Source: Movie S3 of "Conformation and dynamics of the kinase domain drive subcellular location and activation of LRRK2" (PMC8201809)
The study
The authors ask how the kinase domain and the other domains of LRRK2 control its activity and its location in the cell, using live imaging, kinase assays, hydrogen-deuterium exchange and simulations.

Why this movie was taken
It is part of a live-cell set in which full-length wild-type or G2019S (Parkinson's mutant) LRRK2 is followed during treatment with MLi-2, a high-affinity LRRK2 kinase inhibitor, or after its washout. From the text and file order this file should be wild-type LRRK2 with MLi-2; the file itself has no caption and no label for genotype or drug. HEK293T cells transiently express YFP-tagged LRRK2 (green; brightness reports where the protein is and how much). Single panel, confocal fluorescence. The dose (100 nM) and maximum-intensity projection are stated only for the G2019S figure. The printed clock runs from 0 to 2 h 08 min over 26 frames, about 5 min apart if evenly spaced; whether zero is the moment of drug addition is not stated. No scale bar.

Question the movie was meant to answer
Does the distribution of wild-type LRRK2 within cells change during MLi-2 treatment, and if so, how and when?

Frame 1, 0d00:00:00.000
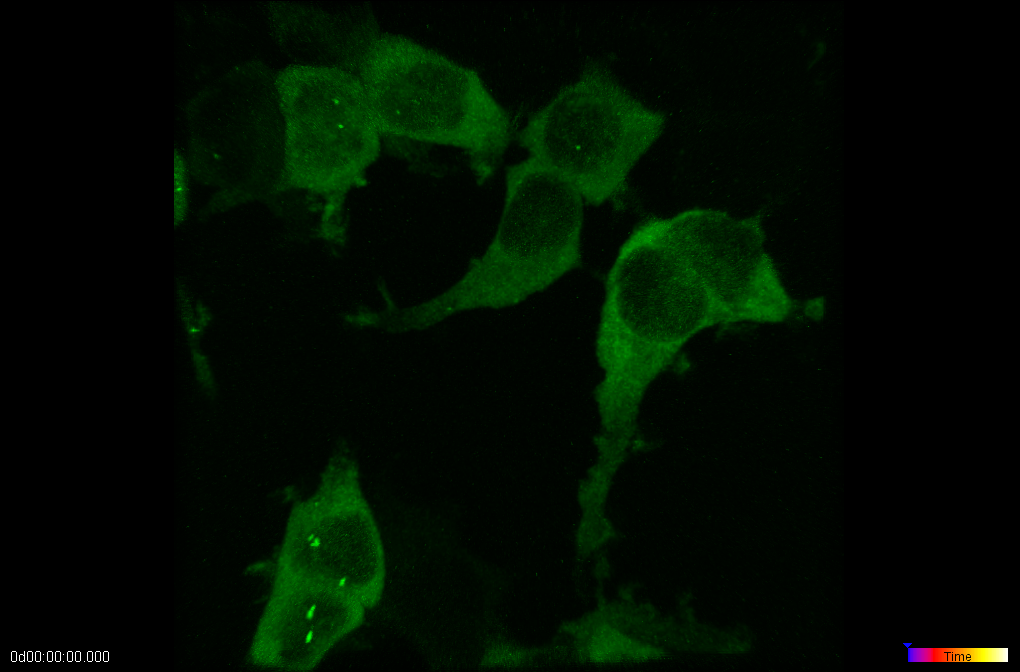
LRRK2 is a large multidomain protein in which a ROC-COR GTPase module sits beside a kinase domain, flanked by N-terminal repeats and a C-terminal WD40 domain. Other work shows that most of it rests in the cytosol, with the N-terminal repeats shielding the kinase and 14-3-3 proteins bound to phosphorylated sites, while a small fraction is recruited to membranes to phosphorylate Rab GTPases. MLi-2 occupies the ATP pocket and favours a closed, active-like kinase conformation, so it can block catalysis and still change the protein's shape. In other studies, such inhibitors drive LRRK2 dephosphorylation and assembly along microtubules. The experiment asks whether that redistribution happens here.

At clock zero, LRRK2 is still mainly cytosolic: YFP-LRRK2 fills cell bodies and tapering processes almost evenly, and the nuclei are much dimmer, as expected for a protein too large to diffuse readily through nuclear pores. I see no filaments. Several cells carry one or two small puncta, and the pair of adjoining nuclear regions in the lower cell group has larger, bright, elongated clusters nearby. These are probably overexpression assemblies or LRRK2 on a perinuclear compartment; without a second marker I cannot tell. Since they are already present, they cannot be counted as later responses. Expression varies between cells, as is usual in transient transfection.

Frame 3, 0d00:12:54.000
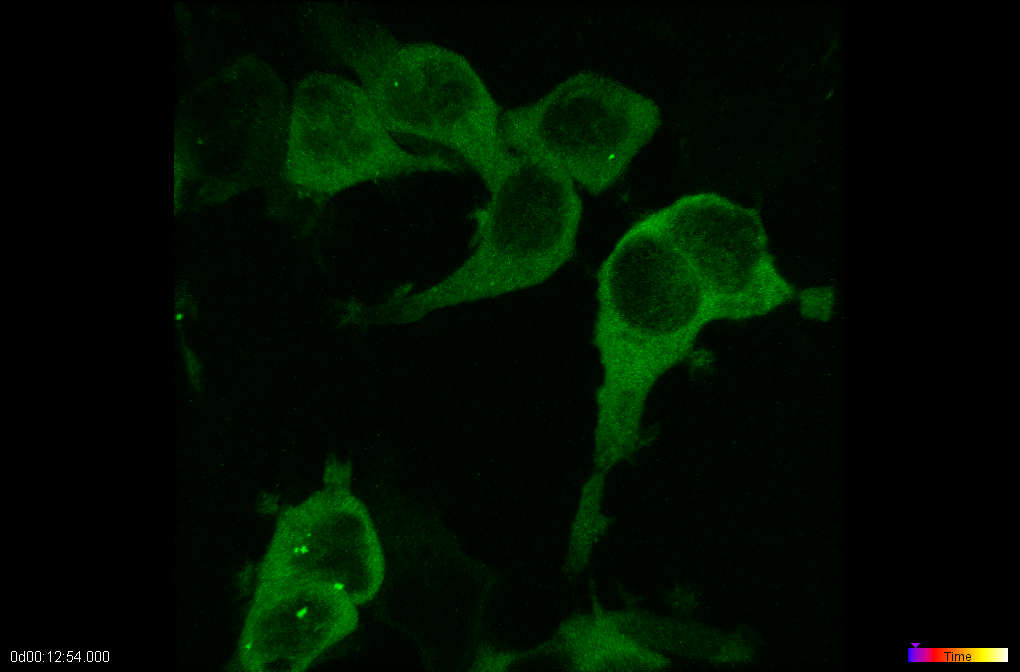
LRRK2 remains a mainly cytosolic protein almost 13 minutes in: YFP-LRRK2 still fills cell bodies and processes evenly, nuclei stay dimmer, and no filaments have formed. If MLi-2 is already present, kinase block has not yet visibly reorganised the protein. That is plausible, since drug binding may be quick while dephosphorylation, loss of 14-3-3 and assembly on microtubules could take longer.

The puncta are mobile and few. In the upper right cell, one seen over the nucleus was in the cytoplasm by 5 minutes and stays there, while the lower cells keep their bright clusters in altered positions. Two puncta in an upper left cell are no longer visible, through dispersal or loss of focus.

The cells also remodel their edges: the lower group's tapered tip is now blunt, and upper cells spread toward each other. Most of this falls in the nearly 8-minute gap after the 5-minute frame, possibly a pause for drug addition. The slightly brighter cytoplasm could be refocusing, so I do not read it as new LRRK2.

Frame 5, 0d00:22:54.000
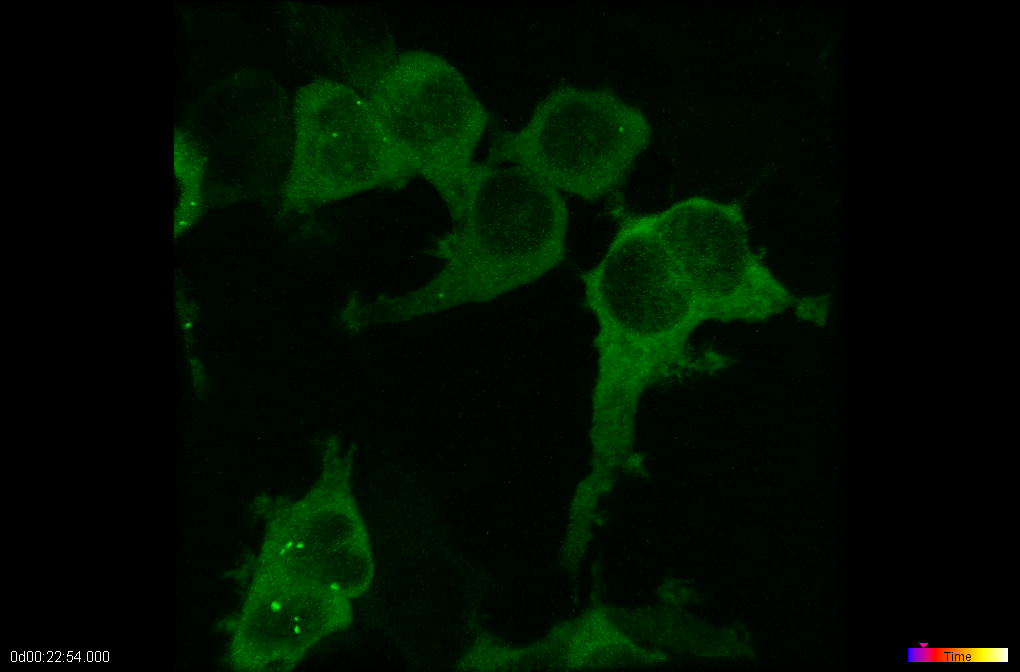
LRRK2 stays mostly in the cytosol through nearly 23 minutes: YFP-LRRK2 still fills cell bodies and processes diffusely, nuclei remain dimmer, and no filaments are visible. If MLi-2 is present, its effect on the kinase has not yet become a large-scale move onto microtubules. The protein may still be losing phosphates and 14-3-3, steps this reporter cannot show.

The small assembled pool keeps rearranging. By 18 minutes an upper left cell shows puncta again, and both it and the central cell have puncta at 23 minutes. The spot in the central cell's long process stands out more clearly now, but a spot at about the same place was there at clock zero and 5 minutes, so it is probably the same assembly rather than a new one. The lower group's clusters shift and look more divided, which could be splitting or movement through the focal depth. None of this needs to be an inhibitor response, and the return of spots makes lost focus or movement a better explanation for the earlier disappearance.

The cells remain motile, with the lower group re-extending a forked tip and the right pair pushing out a ruffled protrusion.

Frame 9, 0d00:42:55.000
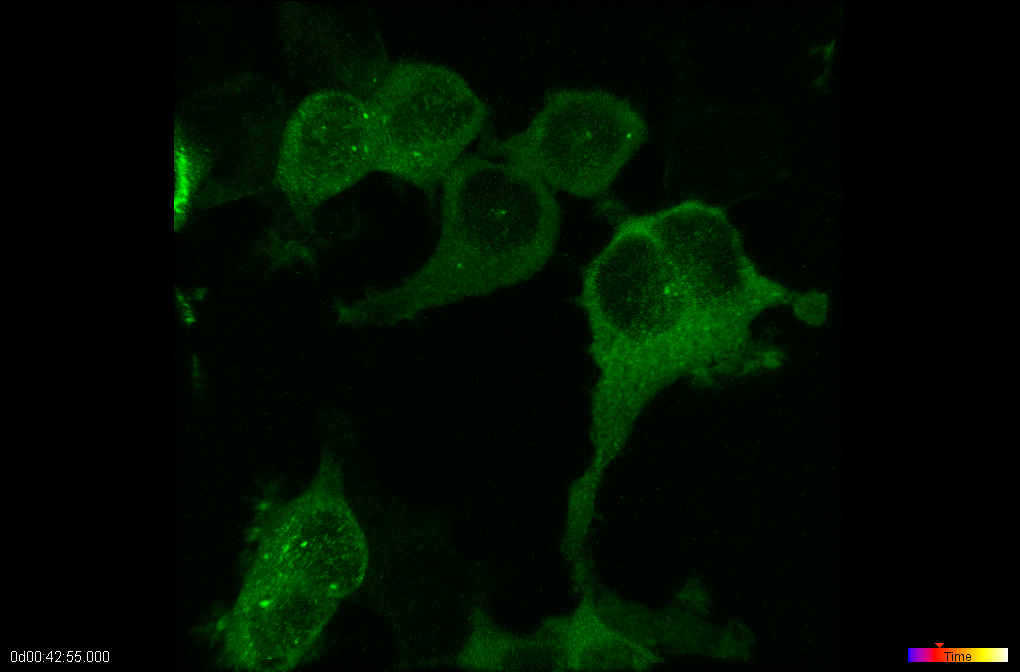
LRRK2 is now leaving its uniformly dispersed state and starting to assemble, at different rates in different cells. From about 28 minutes YFP-LRRK2 gathers between the right pair's nuclei, and by 33 minutes foci also appear over the nuclei of the central and upper right cells and then persist. They differ from the older cytoplasmic spots in place rather than in lifetime, since the upper right cell's peripheral spot and the one in the central cell's process have also lasted. Between 33 and 43 minutes the lower group and then the left cell of the upper left pair turn granular, its neighbour much less so. The cell cut off by the left edge brightens, though with so little of it in view this may be movement. The lower group also shows short streaks, but no cell has a clear filament network, and much of the protein remains diffuse.

If MLi-2 is present, the delay fits slow dephosphorylation and 14-3-3 loss before assembly. The single foci, with faint short rays in the central cell at 33 minutes, may mark LRRK2 on microtubules near the centrosome, lying above or below the nucleus. Vesicles or aggregates remain possible without a second marker. Focal drift could contribute, but the spread across several cells argues for real redistribution.

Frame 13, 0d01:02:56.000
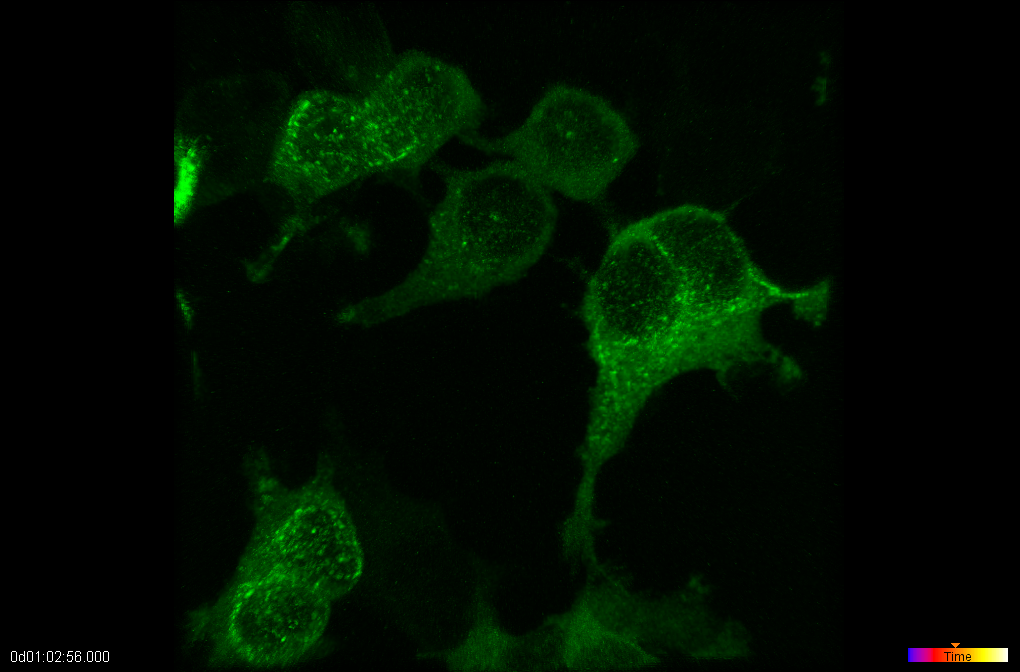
LRRK2 assembly now spreads through most of the well-expressing cells, as many small assemblies join into short linear pieces. In the upper left pair, YFP-LRRK2 puncta multiply from about 48 minutes, first in the left cell and then in its neighbour, and by 58 to 63 minutes some line up as short curved strands along the cell margin. The right pair keeps pace with that second cell: a streak lies at the base of its narrow side protrusion by 58 minutes, and by 63 minutes strands run along the protrusion and gather beneath and between the nuclei. The lower group gathers LRRK2 around both nuclei as its large early clusters become indistinct, perhaps through dispersal or loss of focus.

These tracks suggest LRRK2 oligomerising on microtubules, probably from many sites at once, though rows of vesicles could look similar. The dimmer central and upper right cells lag, keeping their single foci with only sparse new dots, and the bottom cells stay diffuse. Cells that began brighter are therefore ahead of the dimmer ones, which fits assembly favoured by higher LRRK2 concentration. Among the brighter cells the order does not follow brightness, since the upper left cell leads the brighter right pair by about 10 minutes, so something besides expression also matters. Considerable diffuse protein remains.

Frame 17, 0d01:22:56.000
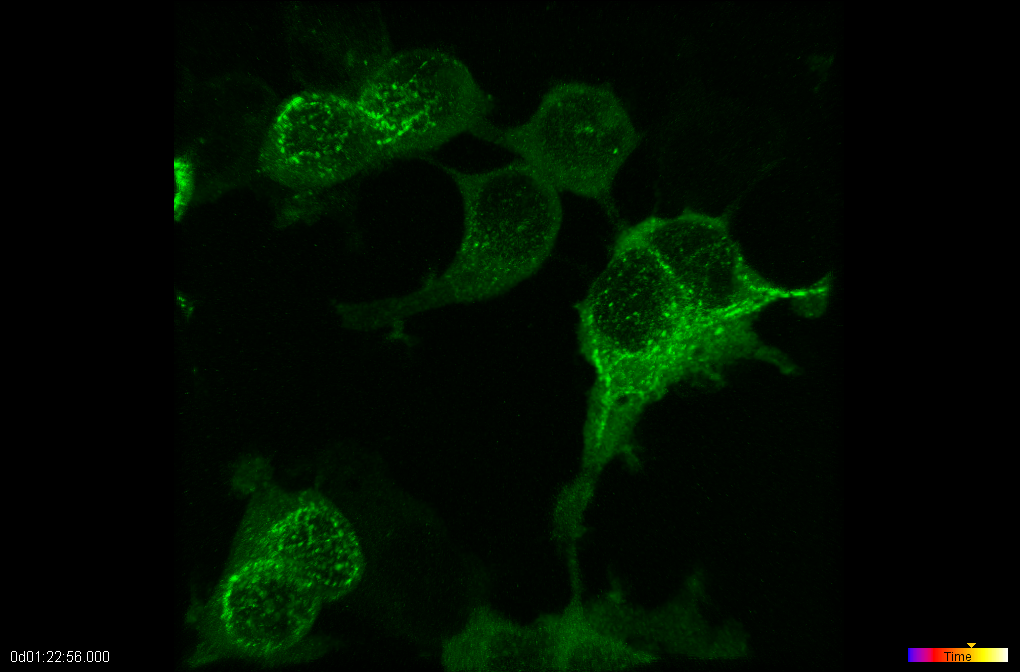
LRRK2 assemblies now consolidate into longer, cytoskeleton-like tracks. This is clearest in the right pair, where YFP-LRRK2 strands thicken gradually through 78 minutes. By 83 minutes they run from the narrow side protrusion to beneath the nuclei, with another strand entering the base of the long process and fine lines crossing one nuclear region. Their continuity and alignment with the processes favour LRRK2 decorating, and perhaps bundling, microtubules over scattered vesicles, although there is no tubulin marker to prove it.

The upper left pair concentrates LRRK2 in coarser beads and short strands around the nuclei, leaving the outer cytoplasm smoother as one cell withdraws a process. The lower group does much the same, its assemblies outlining both nuclei, probably on the perinuclear microtubule cage. Microtubule layout may therefore shape the pattern in each cell.

The central cell gains more puncta and the upper right cell has a short bar with a few spots, so both still lag. The bottom cells remain diffuse.

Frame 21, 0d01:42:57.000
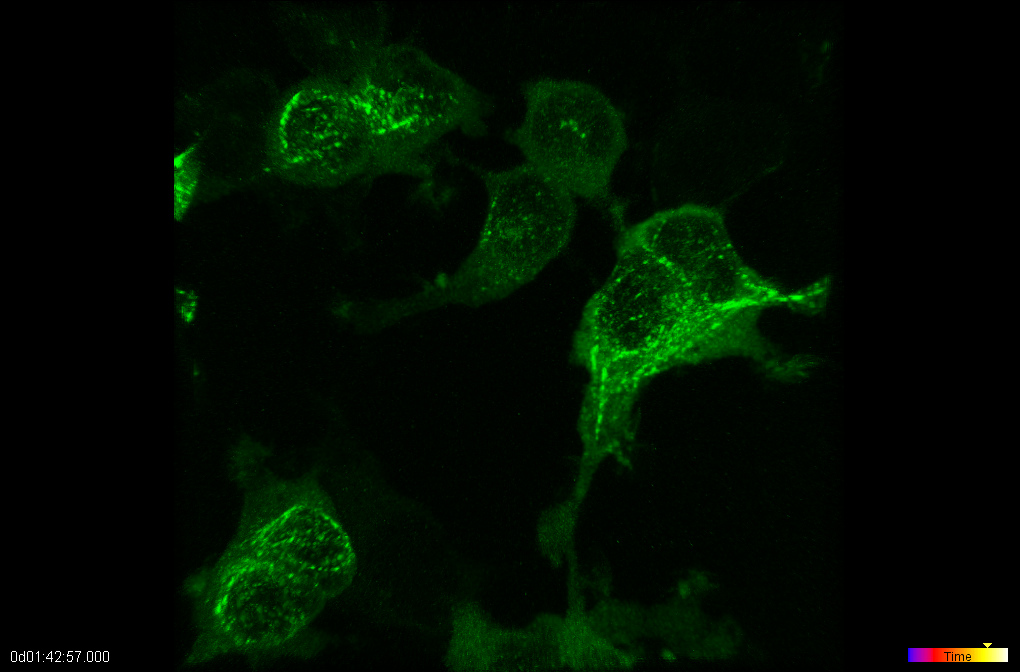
LRRK2 assembly is now mostly maturing in the well-expressing cells: beads lengthen and line up into tracks, with few new sites appearing. The upper left pair forms a nearly continuous arc beside one nucleus, with beaded lines crossing that nucleus, and a thick bar among beads in the neighbour. In the right pair, a strand in the long process sharpens and is joined by a shorter parallel one, while tracks thicken from beneath the nuclei into the side protrusion. In the lower group, YFP-LRRK2 draws up into curved strands along the nuclear margins, which supports the perinuclear microtubule cage suggested earlier, but over the nuclei themselves it remains beaded.

The diffuse cytoplasm dims slightly in the upper left and lower cells, as expected if soluble LRRK2 feeds the tracks, although cells without tracks also fade a little, so bleaching could contribute. The right pair shows no such fall, and its overall signal is well above its starting level. Local loss of soluble protein is thus not required for tracks to grow; continued synthesis or a change in cell height could supply the extra signal.

The lagging cells advance slightly. The central cell gains puncta and keeps a row of them along one side of its nucleus from 88 minutes, and the upper right cell's bar becomes a small cluster of spots, probably early assembly. The dim bottom cells remain largely diffuse, consistent with a concentration dependence. Meanwhile cells still retract and reshape, so the tracks form in motile cells.

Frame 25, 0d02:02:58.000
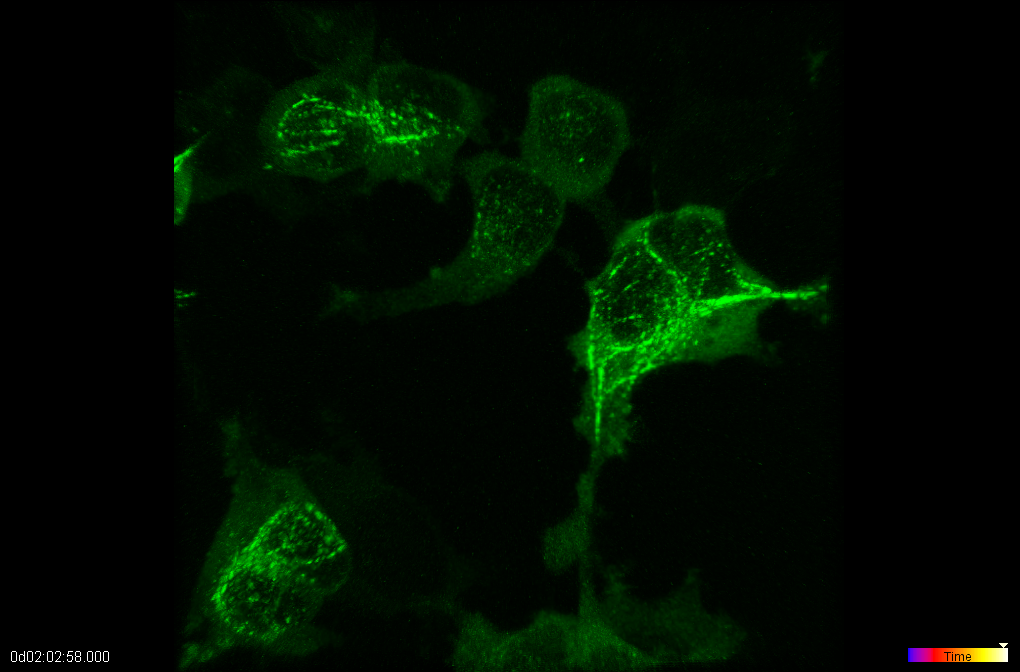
LRRK2 assembly is now mainly rearrangement and bundling of existing tracks. In the right pair, YFP-LRRK2 tracks in the side protrusion tighten into one straight, thick bundle, while separate assemblies become fewer and more of the assembled protein lies in long pieces. The line between the nuclei becomes more continuous, and short streaks over one nucleus lengthen in parallel. This fits LRRK2 decorating microtubules that gather together: in other cells, MLi-2 treatment packs microtubules decorated by LRRK2 carrying the I2020T mutation into parallel bundles [PMC13405622]. Here the bundling itself is inferred from shape.

The upper left cell's perinuclear arc thins along its outer side and extends over the top of the nucleus, while the beaded lines already crossing the nucleus straighten into bars by 123 minutes. Arc and bars coexist, so the scaffold probably flexes or turns with the cell rather than being replaced. The lower group keeps strands along its nuclear margins with beads over the nuclei, and shows little further change.

The upper right cell's cluster scatters by 108 minutes into small dots and one persistent brighter spot; the central cell remains punctate and the bottom cells diffuse. The right pair's lower margin still holds strong diffuse signal, so tracks thicken there without visibly emptying the soluble pool.

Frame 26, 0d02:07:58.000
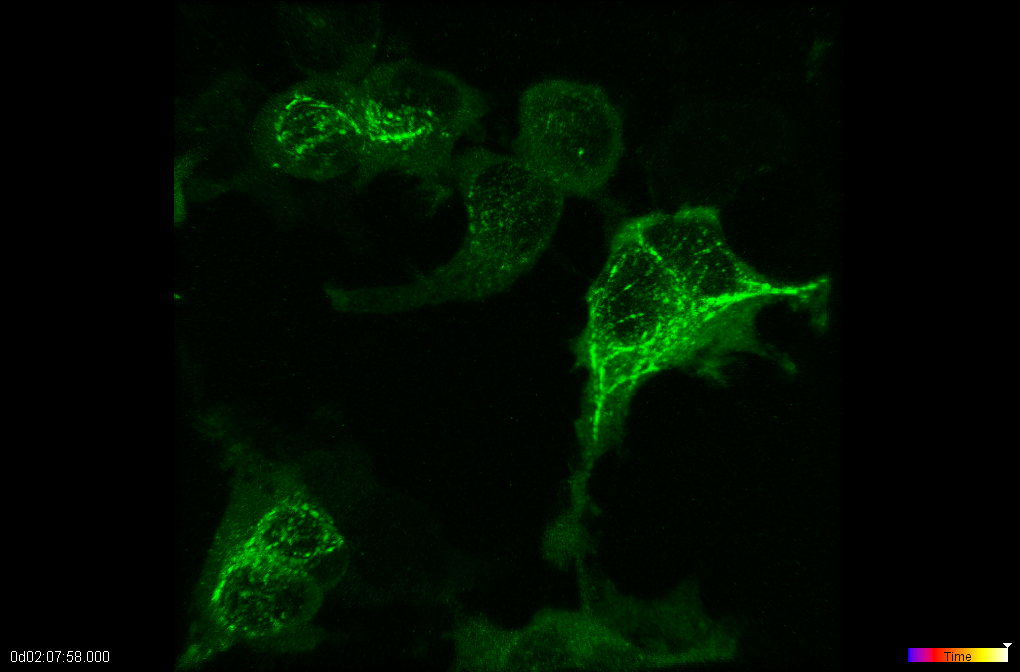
LRRK2's filamentous state holds to the end of the movie: YFP-LRRK2 keeps essentially the same tracks in the right pair, between the nuclei, into the long process and along the side-protrusion bundle, which bends slightly near its end. The scaffold is therefore stable over five minutes even as the cell edge remodels. The right pair's lower margin re-extends a thin projection that had shrunk back at 123 minutes and pushes out ruffles beside it; both carry only diffuse LRRK2, probably because these short-lived, likely actin-driven protrusions hold few microtubules.

In the upper left cell, the perinuclear arc persists and reaches further toward the neighbour, while the straight bars over the nucleus become less distinct and tilt. This is a modest shift of the network or of focus within one lasting scaffold. Its neighbour keeps its thick bar and steeper streaks.

The central and upper right cells remain punctate and the bottom cells essentially diffuse. Overall, LRRK2 goes from dispersed to foci at about 30 minutes and tracks by about 60 to 80. In other work on HEK293T cells, wild-type LRRK2 was cytosolic without inhibitor and filamentous in about 80% of cells after 2 h of 100 nM MLi-2 [PMC6660771], so the outcome is consistent with MLi-2, though drug timing and an untreated control are not shown here.

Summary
LRRK2 couples a GTPase module to a kinase within a large, mostly cytosolic protein. Other work shows that inhibitors like MLi-2 favour a closed kinase conformation and drive LRRK2 onto microtubules [PMC8589421]. Here YFP-LRRK2 stays largely diffuse, apart from a few puncta and early clusters, until about 23 minutes. It begins to gather between the right pair's nuclei at 28 minutes, and foci appear in other cells by 33. Granules spread from 33 to 43 minutes, and short strands form by 58 to 63. Longer tracks consolidate by about 83 minutes, then align, bundle and rearrange until 128 minutes. They lie along the nuclei in the upper left and lower cells, where beads also persist, and run into processes in the right pair. This gradual course suggests oligomerisation from many sites along a pre-existing scaffold, probably microtubules. Assembly is uneven: the central and upper right cells remain mostly punctate, and the dim bottom cells stay largely diffuse while cell edges keep remodelling.

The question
Yes, LRRK2's distribution changes, from mainly diffuse to punctate and then filamentous in the well-expressing cells. The 0 and 22:54 frames show the diffuse state, 1:02:56 shows widespread granules and first strands, and 1:42:57 and 2:07:58 show tracks. The movie answers clearly that redistribution occurs, how it proceeds and when on the printed clock. It answers only partly whether MLi-2 causes it: genotype and drug are inferred from file order, the time of addition is unknown, and there is no untreated control. Outside evidence supports the drug: without inhibitor wild-type LRRK2 is cytosolic, whereas 2 h of 100 nM MLi-2 gives filaments in about 80% of HEK293T cells [PMC6660771]. In the same paper's uncaptioned companion movies, one field passes from diffuse to filamentous on a similar clock, and two begin with filaments that fade over about 3 to 3.5 h, as expected for washout. Microtubule identity is also inferred from shape. Focus changes may alter individual strands, but cannot easily explain progressive assembly in several separate cells.

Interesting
1. LRRK2 assembly stalls at different stages in neighbouring cells. The cells that started brightest (upper left, right and lower) became granular by about 43 to 53 minutes, while the dimmer central cell followed later, the upper right cell hardly progressed and the bottom cells stayed diffuse. This fits a concentration threshold, with moderate confidence from so few cells; within the bright cells the order does not follow brightness, so phosphorylation or microtubule state may also matter. Titrating expression, including endogenously tagged LRRK2, and plotting onset against starting intensity would test it.

2. LRRK2 tracks occupy only part of each cell: in the right pair's long process they stop partway, and the distal part stays diffuse. LRRK2 may prefer certain microtubules, such as bundled or modified ones; LRRK2 with ROC-COR mutations prefers deacetylated microtubules in other work [PMC4208097], but whether inhibited wild-type protein does is not shown here. Confidence is moderate, because thin distal tracks could be missed. Co-imaging tubulin, with acetylation and tyrosination staining and nocodazole, would test it.

3. The lower group's bright early clusters become indistinct by 63 minutes as granules surround its nuclei. The clusters may be a reversible store feeding assembly; confidence is low, since they could have moved out of focus. Photoconverting the clusters and following them in full z-stacks, with centrosome and lysosome markers, would test this.

